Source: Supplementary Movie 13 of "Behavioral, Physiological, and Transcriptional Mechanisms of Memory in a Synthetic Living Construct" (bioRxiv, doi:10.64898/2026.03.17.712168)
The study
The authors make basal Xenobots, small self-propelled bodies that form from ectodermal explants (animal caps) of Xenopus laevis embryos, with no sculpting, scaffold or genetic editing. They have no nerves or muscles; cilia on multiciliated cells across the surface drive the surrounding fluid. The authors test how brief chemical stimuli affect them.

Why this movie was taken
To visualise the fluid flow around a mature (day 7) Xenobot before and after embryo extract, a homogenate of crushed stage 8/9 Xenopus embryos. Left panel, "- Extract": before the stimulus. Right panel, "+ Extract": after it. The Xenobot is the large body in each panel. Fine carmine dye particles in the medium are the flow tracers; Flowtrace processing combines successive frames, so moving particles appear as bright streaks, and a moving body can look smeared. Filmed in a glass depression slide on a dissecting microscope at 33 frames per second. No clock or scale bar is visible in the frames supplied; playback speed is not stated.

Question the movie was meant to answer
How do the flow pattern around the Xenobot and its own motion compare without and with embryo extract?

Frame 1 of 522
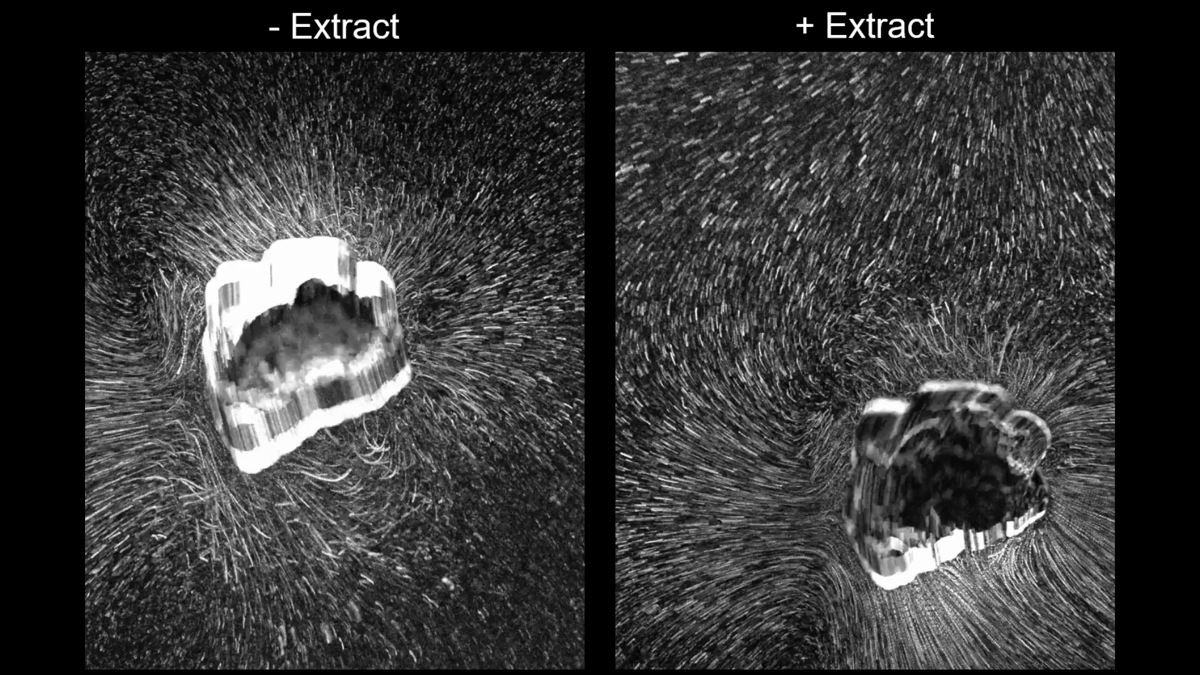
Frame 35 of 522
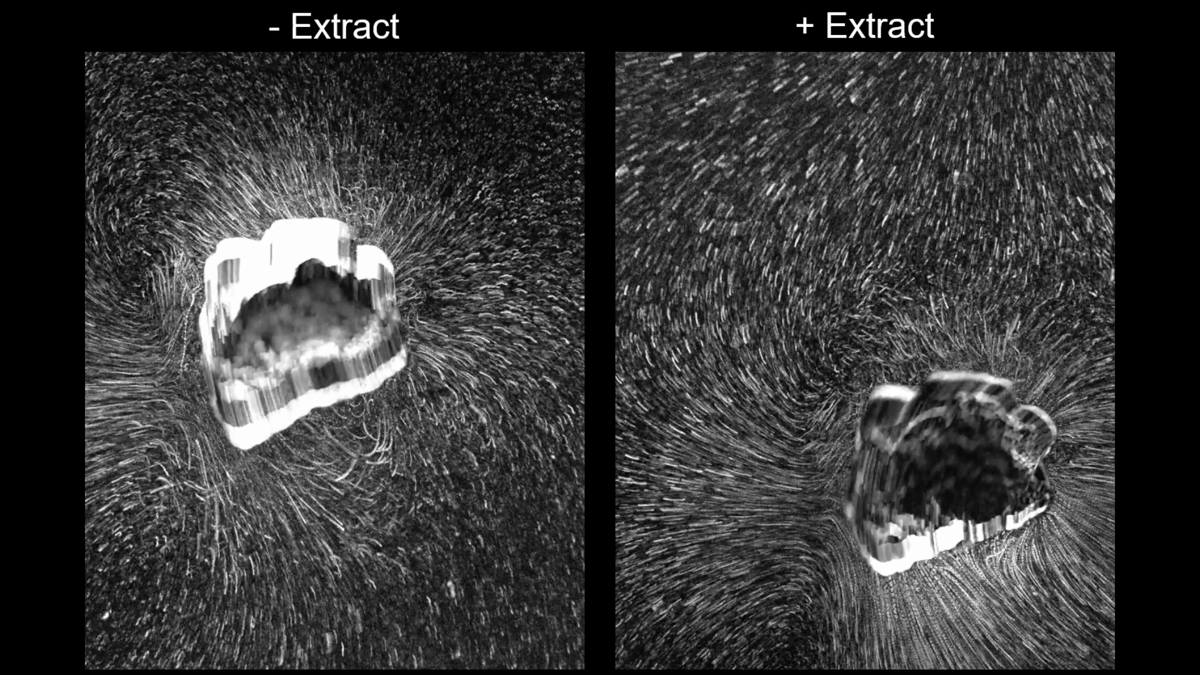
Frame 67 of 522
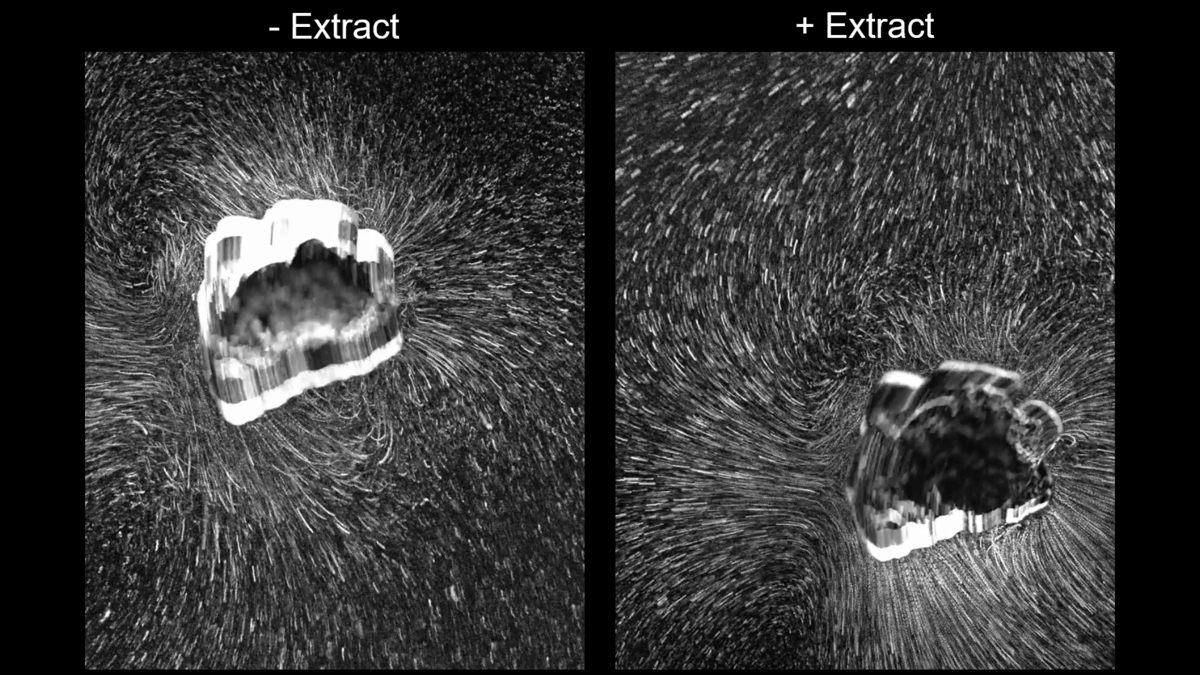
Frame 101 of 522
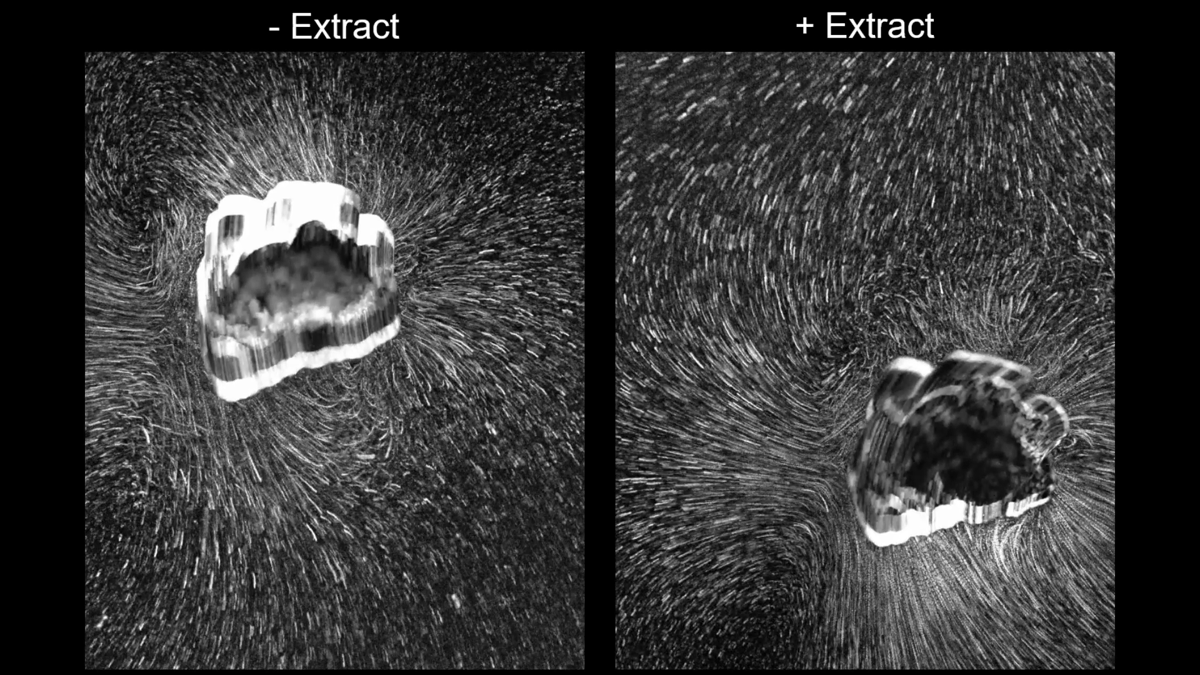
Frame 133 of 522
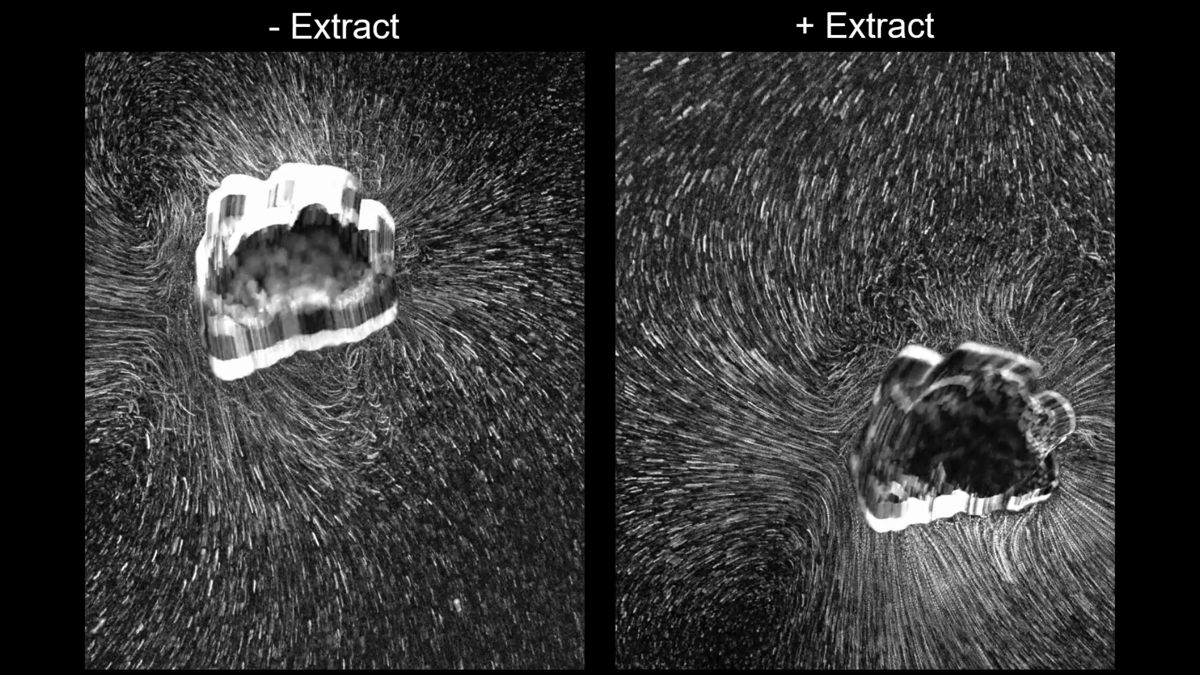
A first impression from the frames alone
Without any stimulus, the flow drifts toward the layout later seen with extract. Seen: early in the run before extract, flow behind the flat edge is local, with bright curls, and flank inflow reaches the body close to the rear corner. By frames 197-255 the curls have gone, a long aligned rear fan trails the body, and inflow meets the flank nearer mid-body before splitting toward lobes and rear. A strong flank stream with a long rear fan is also the main feature after extract. Body speed and turning stay steady meanwhile. Inference: the baseline flow is not stationary, so part of the before/after contrast could depend on which moment is compared. The drift could reflect slow change in ciliary coordination, a developing wake of advected carmine, or a changing distance to the glass. The notes record the tracks falling into line but not that the run moves toward the post-extract pattern.

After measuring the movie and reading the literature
Apparent flow drift is mostly the body turning
In the one clip available, the currents around an unstimulated Xenobot seem to drift toward the post-extract pattern, but measured in axes that turn with the body they change little, so most of the drift is the body rotating and swimming up the picture.

What could not be tested comes first: raw frames, longer baselines and vehicle-treated flow are not supplied, so everything below concerns one Xenobot in one clip, through Flowtrace images.

The first reader saw unstimulated flow drift toward its later post-extract layout. The visual impression is real: bright curls behind the flat edge fade and a longer fan appears. But the clip is about 255 frames played twice, and in it the body turns 19 degrees and swims 142 pixels up a fixed frame, opening the view behind it from 221 to 363 pixels.

I measured velocity from newly lit streak tips in axes turning with the body, close to the test the reader named. First and last thirds agree at 0.971, with median near-field speed 0.291 and 0.290 pixels per frame. The far rear flow was present in the first 30 frames and does not grow; the inflow split has no trend. Without co-rotation, correlation with the start falls to 0.71, against 0.91-0.95 with it. The approach to the post-extract field falls from 28% of the difference to 9%, or 5% without frames 1-30.

The measure can see change: before and after extract correlate at 0.60-0.66. In 2 of 2 other recordings measured, co-rotation restores most of the agreement (0.77 and 0.90, against values below zero), though agreement still declines as the body turns.

Several measurements go against a perfectly constant flow. The 9% residue has an interval excluding zero (5-15%). Frames 1-30 stand apart from the rest. Streak alignment in the far rear rises from 0.31 to 0.51 by frame 57, and rear-corner streaks rotate from 48 to 71 degrees even in body axes, although rear-corner velocity turns by under 2 degrees. The rear-right eddy weakens (reversed vectors 24% to 7%), the body slows about 12%, and far and right-hand flow turns back by about the body rotation. I infer that tracer loss, depth or walls could do this; cilia are not excluded as a minor contributor.

The paper states that thrust location and pattern stay constant while intensity varies. Its Figure 3C appears to pair an early pre-extract pose with a later post-extract pose, so picture-frame appearance partly reflects orientation; Fig. 3G's peak speeds do not depend on it. In this clip the claim that baseline drifts into the post-extract state is not supported: about nine tenths of the before/after difference remains whichever third is used. The useful caution is modest: compare streak images of a turning body in body axes.

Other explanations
1. Slow change in ciliary coordination before stimulus. For: residual 9% (5-15%), shrinking eddy, distinct frames 1-30. Against: near-field jets, speeds and split hold; about half the residue goes with frames 1-30. Cilia were not imaged here. Main cause 0.07; minor contributor 0.25.
2. Wake of advected carmine. For: bright tracer is lost and streak alignment rises by frame 57. Against as a growing flow: speed at y=308 is 0.27 px/frame in block 0 and 0.24 in block 7; little inertia at this scale (established knowledge). Main cause 0.08; it probably contributes to appearance.
3. Changing depth, glass distance, roll or focus. For: slowing and eddy loss are compatible. Against: outline registers at 0.97 or better. Depth untested. Main cause 0.05.
4. Flowtrace or video artefact. Duplicate and blended frames exist; body-interior vectors look consistent with the tracked motion, so it is unlikely to create the drift.

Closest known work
Nearest, opened: the source preprint (10.64898/2026.03.17.712168): states a constant layout with varying intensity. Left as new here: only the body-axis measurement that the drift in this clip mostly vanishes on co-rotation, a method check. PMC13185861 (opened by passages): biobots repeat movement motifs; no flow field in passages read. PMC11888266 (opened by passages): tracks position and body angle of CiliaBots; no flow field over time in passages read. PMC7616087 (abstract only): cilia bundles as local forces in Xenopus skin. PMC12015265 (abstract only): same construct, transcriptomics.

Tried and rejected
Movie 15 colour-map decoding: arrows and colour matching left many pixels blank; its first/last correlation (0.77 before, 0.91 after extract) is lower for the unstimulated side, which goes against my reading if taken at face value, but it was not corrected for body motion and the decoding is poor; judged by eye only. Thresholded body tracking was unstable in the right panel, replaced by registration. Frames 257-511 as a replicate: a loop. Left/right comparison on unequal grid points overstated convergence (0.53 to 0.66); redone on common points.

